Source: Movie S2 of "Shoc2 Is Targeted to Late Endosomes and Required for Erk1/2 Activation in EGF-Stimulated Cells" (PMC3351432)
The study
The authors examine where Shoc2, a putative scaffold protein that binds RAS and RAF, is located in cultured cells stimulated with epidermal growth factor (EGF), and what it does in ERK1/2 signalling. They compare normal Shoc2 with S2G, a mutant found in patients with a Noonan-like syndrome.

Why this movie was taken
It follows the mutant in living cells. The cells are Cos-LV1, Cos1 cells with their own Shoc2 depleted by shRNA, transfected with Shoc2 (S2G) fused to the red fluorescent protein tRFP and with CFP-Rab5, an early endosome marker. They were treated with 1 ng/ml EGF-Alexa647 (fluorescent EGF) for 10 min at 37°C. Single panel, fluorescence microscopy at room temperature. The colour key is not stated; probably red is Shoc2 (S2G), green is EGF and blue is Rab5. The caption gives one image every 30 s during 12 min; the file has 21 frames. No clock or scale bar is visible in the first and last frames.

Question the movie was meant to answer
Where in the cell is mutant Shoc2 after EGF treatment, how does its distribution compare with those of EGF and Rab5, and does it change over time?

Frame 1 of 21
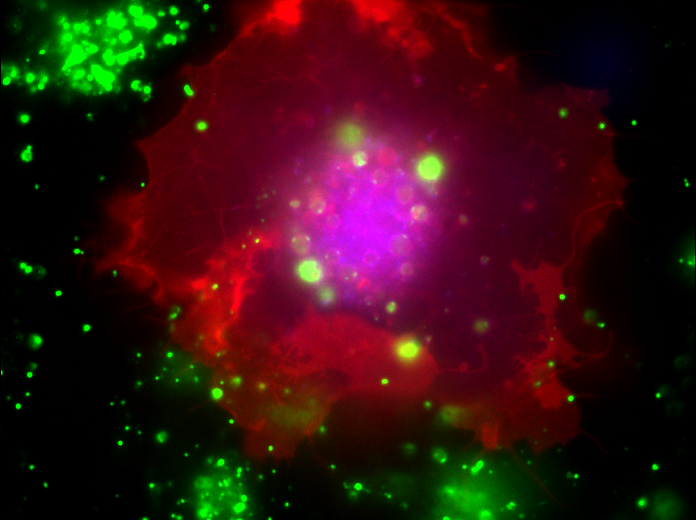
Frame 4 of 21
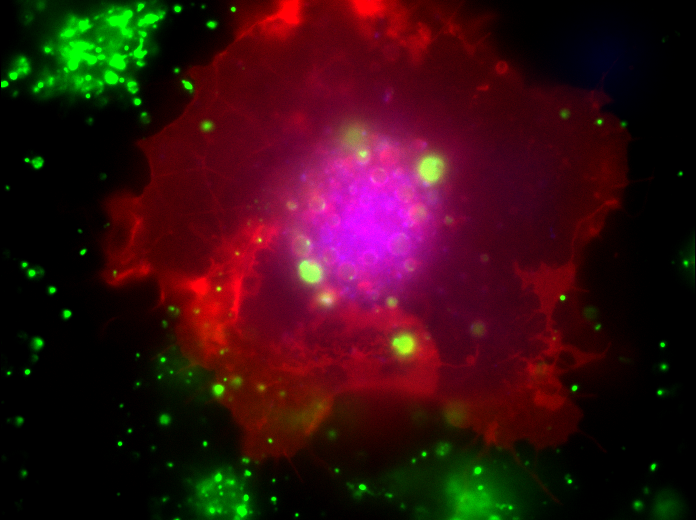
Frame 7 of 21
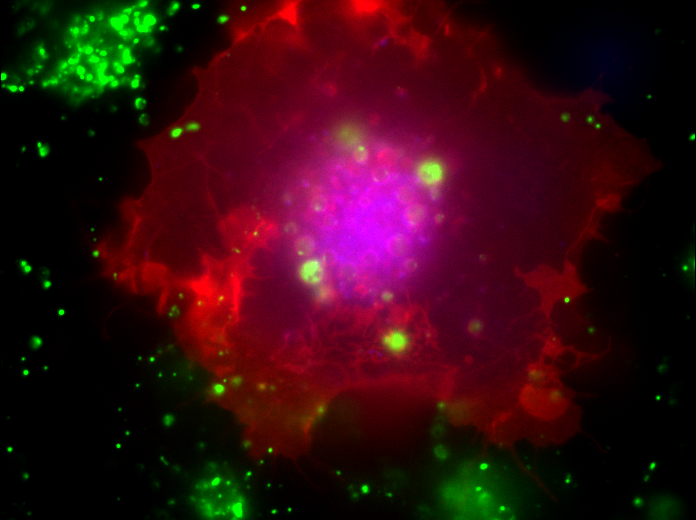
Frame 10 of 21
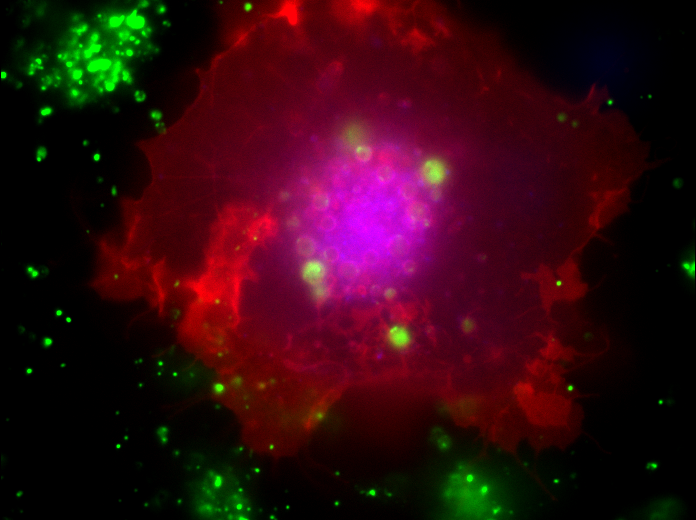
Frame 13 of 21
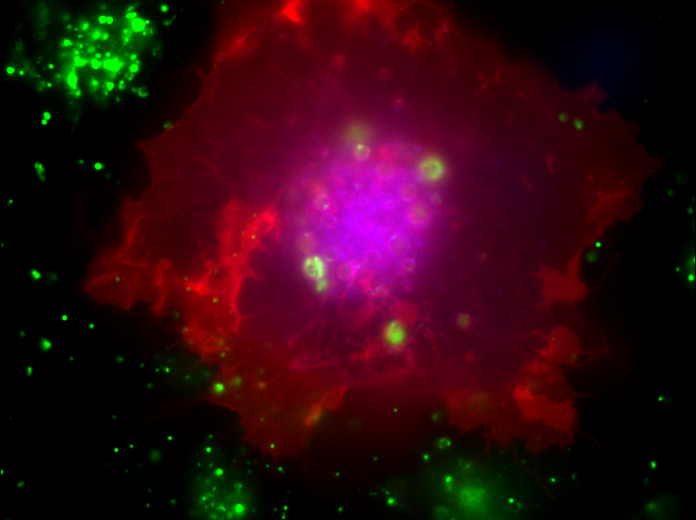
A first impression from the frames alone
Shoc2 (S2G) and Rab5 share round vesicles, many with little EGF, while most small EGF carriers lack the mutant. Seen: many round vesicle outlines in the centre carry Shoc2 (S2G) with Rab5, and only some contain obvious EGF. Small EGF spots within the labelled outline usually have no matching Shoc2 spot. Inference: the endosomal mutant may follow bulk membrane uptake or Rab5-driven enlargement rather than activated receptor, so presence on endosomes need not mean recruitment to EGF signalling complexes. Widefield haze makes counts uncertain.

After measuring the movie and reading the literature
Mutant Shoc2 rings hold dim, uneven EGF
In one cell, the patient mutant of Shoc2 and the early-endosome marker Rab5 outline many of the same round vesicles, as the paper reports; about two thirds of the repeatedly detected rings have more EGF signal than most ring-free places, a few have none measurable, and most small EGF dots lack visible mutant.

What decides the mechanism is missing. There is no unstimulated mutant cell, no unrelated lipid-anchored protein and no confocal stack, and the only other movie is single-channel wild type. Everything below concerns one cell.

The mutant and Rab5 do share round vesicles. Separate channels show hollow mutant rings in the perinuclear centre, many with a matching Rab5 ring. A red-only search found 103 detections against 12 in an inverted null. Linked in time, 15 tracklets were seen at least twice, representing at most 14 vesicles; 10 of 15 had clear Rab5-ring contrast and 5 did not.

EGF in these rings is dim and uneven, but usually present. Ten of 15 tracklets exceeded the control 75th percentile, where about four are expected. Only three exceeded the 90th percentile, and two had none measurable, both beside brighter vesicles. Pooled detections were above control in every time group. Thus the reader was right that EGF is low in many, but few or none are shown to be EGF-free. The display exaggerates the contrast: EGF-rich bodies saturate, dark values are clipped, and green falls to 28%. The lower-right vesicle named by the reader carries EGF, mutant and Rab5.

Most small EGF spots lack a mutant peak: only 14-36% pass a level that 10% of random places pass. In the periphery this excess was significant in six of six frames, which speaks against complete separation. Spots are as dense outside the cell as inside its periphery, and tiny vesicles on a bright mutant-coated surface are hard to see, so the gap is not secure.

For the passive-passenger reading: strong ruffle label, no correlation between mutant ring contrast and EGF (0.12, P=0.68, n=15), and one mutant-bright body without EGF or Rab5 throughout. Against it: EGF in most rings, and the paper's unshown statement that mutant was mainly at the plasma membrane before EGF. The null correlation is weak evidence. Neither passive flow nor RAS-linked recruitment is excluded.

The source paper already reports mutant-Rab5 donuts and shows EGF in them (Fig 8C). Its Fig 8A-B shows EGF as discrete dots on S2G rings, a large ring with no obvious EGF, and EGF spots without mutant, although the text says 'highly co-localized' without a count. Large rings also appear with H-RAS or Rab7 co-expression, so CFP-Rab5 is not their only cause. What remains is a caution on wording, from one cell: low interest.

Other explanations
1) Passive carriage by bulk membrane uptake: for, strong ruffle label and a lamellar sheet turning to tubules, no Shoc2-EGF correlation (n=15), one body with neither EGF nor Rab5, and most small EGF spots without mutant. Against: EGF in most rings, excess of mutant on peripheral EGF spots in 6 of 6 frames, and the paper's statement that the mutant is mainly plasma-membrane before EGF (data not shown). About 50%, not tested.
2) Recruitment to RAS/EGFR complexes: for, Shoc2 binds RAS, H-RAS rings in Fig 8A-B, EGF in most rings. Against: no correlation with EGF, though a null with n=15 in haze is weak. About 30%, not tested.
3) Rab5 overexpression enlarges the endosomes: plausible contributor (about 50%), but large S2G rings also occur with H-RAS and Rab7 co-expression, so not the only cause. Not tested.
4) Bleed-through of red into green: in 1,496 bright top-ruffle pixels (red median 219) green was 0 at all quartiles; under 5%. Low green of 7 in two lower regions is explained by nearby out-of-focus EGF (inference).
5) Missing mutant on small EGF spots is a detection limit or spots outside this cell: about 50% for that part.

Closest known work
PMC3351432 (opened, the source): same S2G/Rab5/EGF donuts; what is left is only a rough one-cell score of uneven EGF and of EGF spots without mutant. PMC3689688 (passages opened): Shoc2 fragment 532-582 on Rab7-positive, not Rab5-positive, donut-like endosomes, with Rab7 overexpression blamed for fused compartments; differs in construct and marker. PMC514490 and PMC6794296 (not opened): Rab5 effector on macropinosomes, and membrane charge and small G-protein localisation; leads only.

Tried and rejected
A strict ring detector found 1-5 rings per frame. A loose one barely beat its inverted null (41 vs 33 in frame 1) and was dropped, with its sector-based Rab5 score. The hand-picked list was chosen with EGF visible. A static-debris test was uninformative: only 2-3% of green spots static anywhere, including off-cell. My first draft said nearly all rings hold EGF; the per-vesicle count narrowed this.

